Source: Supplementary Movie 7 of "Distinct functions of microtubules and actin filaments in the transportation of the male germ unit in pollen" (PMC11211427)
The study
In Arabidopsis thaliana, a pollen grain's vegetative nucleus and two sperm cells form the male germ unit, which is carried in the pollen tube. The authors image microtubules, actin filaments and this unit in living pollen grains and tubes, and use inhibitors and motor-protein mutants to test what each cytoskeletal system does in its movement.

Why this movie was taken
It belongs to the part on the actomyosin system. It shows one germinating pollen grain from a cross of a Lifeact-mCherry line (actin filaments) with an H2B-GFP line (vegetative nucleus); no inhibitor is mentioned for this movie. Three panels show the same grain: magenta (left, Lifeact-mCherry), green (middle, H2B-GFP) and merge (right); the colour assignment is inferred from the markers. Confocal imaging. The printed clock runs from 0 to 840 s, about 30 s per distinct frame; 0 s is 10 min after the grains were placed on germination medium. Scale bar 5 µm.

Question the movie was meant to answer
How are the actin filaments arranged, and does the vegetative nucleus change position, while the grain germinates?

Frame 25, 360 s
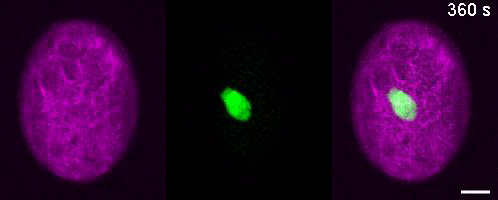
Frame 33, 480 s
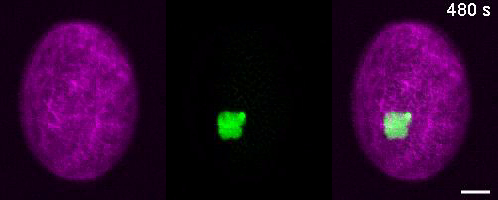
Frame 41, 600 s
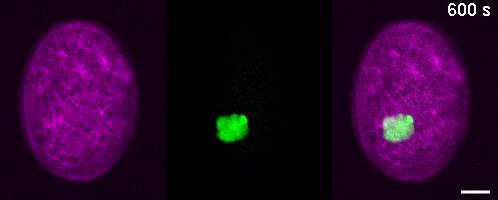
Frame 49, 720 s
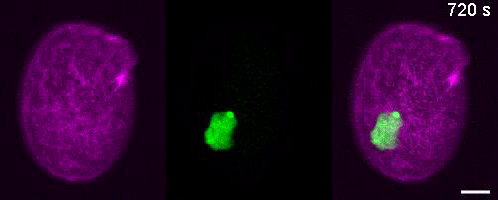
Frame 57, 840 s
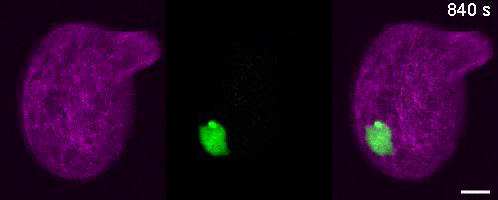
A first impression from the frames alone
The actin patch at the future tube site waxes and wanes, and is dim in the frame before the wall bulges. Seen: Lifeact brightens at this flank by 390 s, peaks at 420 s, fades by about 480 to 540 s, strengthens again at 570 to 630 s, is weak at 660 s, and the bulge is present at 690 s. A strong wedge then appears at one base of the bulge at 720 to 750 s. Inference: this resembles an excitable polarity site that makes repeated attempts, with local actin clearance possibly permitting exocytosis or wall yielding. It differs from the work cited in the notes, in which most grains gathered actin opposite the future site. Focus drift could imitate the dimming.

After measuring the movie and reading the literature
Actin patch flickers before pollen tube emerges
In two of two pollen grains filmed with an actin label, actin gathered at the edge where the tube later emerged and weakened again before the bulge, but a clear return before the bulge was seen in only one, and the last-moment dimming stressed by the first reader was marginal.

What could not be tested comes first: no movie here carries an active-ROP or exocytosis marker, a z-stack, or an actin-labelled grain known not to germinate. The cause of the flicker is therefore untested, and everything below rests on two grains.

An Arabidopsis pollen grain must choose one place on its surface from which to push out a tube. The first reader saw an actin patch at that place come, go, return and dim just before the wall bulged.

The first pulse in this movie is real: relative to the interior, rim actin at the future site stayed at or below 0.96 until 360 s, reached 1.58 at 420 s and fell to 1.15 by 510 s, against a frame-to-frame SD of 0.095 elsewhere. The second rise, to 1.38, is within ordinary variation and its bright point shifts along the rim. The 660 s dimming is barely past the 1st percentile. The patch lies on one shoulder of the later bulge. Against a site-specific reading, the upper pole, which never germinates, also brightens and fades, up to 1.41.

The paper's other actin movie of germination is clearer. The patch appears at 840 s, drifts along the rim, peaks at 1140 s (1.55), fades to 1.09 at 1440 s, returns to 1.52 at 1800 s, dips to 1.23 and peaks again at 2040 s (1.57), immediately before the outline moves outward. Part of its onset coincides with a grain-wide change in texture at 900 s and a brief rise opposite, but the later pulses do not. So the patch weakens before emergence in 2 of 2 grains, clearly returns in 1 of 2, and is dim immediately before the bulge in 1 of 2, marginally.

The simplest reading is that the actin collar the authors place at the site is unstable and is partly dismantled and rebuilt before growth. Rotating actin probably adds to the signal. Repeated excitable attempts remain inference, and clearance of actin to let the wall yield is not supported.

The source paper reports the collar; its Fig. 2f kymograph shows the edge signal changing, without comment in what I read, and Fig. 6e skips the relevant frames. The nearest opened paper, PMC12043234, already shows ROPGEFs gathering, vanishing, returning and drifting at this site. PMC4404733 shows double vesicle peaks, but actin opposite the site in 35 of 38 grains. What is left is an actin example of known behaviour; Ruan 2023 and two Liu papers remain unread.

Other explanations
1. Rotating or patchy cortical actin passing the rim. For: the paper says actin rotates along the edge before germination; the main grain's non-germinating pole fluctuates to 1.41. Against: in Movie 1 the signal stays in the germination sector for over 1,000 s, and other sectors exceed 1.25 only briefly in one. About 25% as the whole account; probably explains much of the main movie's second rise.
2. Focus or section change. For: the passages read give 0.5 micrometre steps but do not say whether these movies are single planes or projections; texture jumps at 900 s in Movie 1. Against: texture, nucleus and outline steady at 660 s in the main movie; later Movie 1 pulses occur with steady interior (128-134) and texture (0.091-0.098). About 10% for the main pulses, 30% for the 660 s dip.
3. Noise or video compression: blocks are visible. Unlikely for the 390-480 s pulse; not excluded for the second rise or the 660 s dip.
4. Bleaching or display scaling: does not explain it, since values are normalised to the interior and rise after falling.

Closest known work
Nearest: PMC12043234 (opened; PLoS Biol 2025). GEF8/9/11 accumulate at the germination site for 2-12 min within 15 min before germination, are lost and return, and drift laterally in about 50%; active-ROP reporter CRIB4 accumulates in 12 of 12 grains and persists continuously to germination in 4 of 12. Same site, timing, intermittency and drift; it follows GEF, ROP and calcium, with no actin imaging in the passages read.
PMC4404733 (opened; Front Plant Sci 2015): ARO1 vesicle peaks at the future site, two peaks in 50% of grains. Its Lifeact, sampled every 10-15 min, gathered opposite the future site in 35 of 38 grains: same intermittency in vesicles, but the actin result goes against a general actin patch at the site.
PMC11211427 (source, opened): collar at the site; no pulsing described.
PMC5225640 (abstract only): SEC3A marks the germination site.
Liu 2018, Liu 2021 (AtFH5, profilin) and Ruan 2023 are cited in the Peer Review File but were not found or read; they may already describe this.
Left as new: only that actin at the site fades in 2 of 2 grains and clearly returns before emergence in 1 of 2.

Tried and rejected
660 s dimming as a trigger: marginal in the main movie, absent in Movie 1, which peaks in the last sample before protrusion. Patch versus dent in the same sample: rho 0.03, n = 17. Dent under the main movie's patch: none; the outline is 1-2 px outward there at 420 s, which a brighter rim could itself produce. Texture as a driver of patch intensity in Movie 1: rho 0.26, p = 0.32, though texture did jump at 900 s. A contradiction with 'actin opposite the site': the source paper already places a collar at the site. First Movie 1 edge-tracking run failed at angles touching a neighbouring grain; rerun without them. Movie 2 as a control: microtubule label.

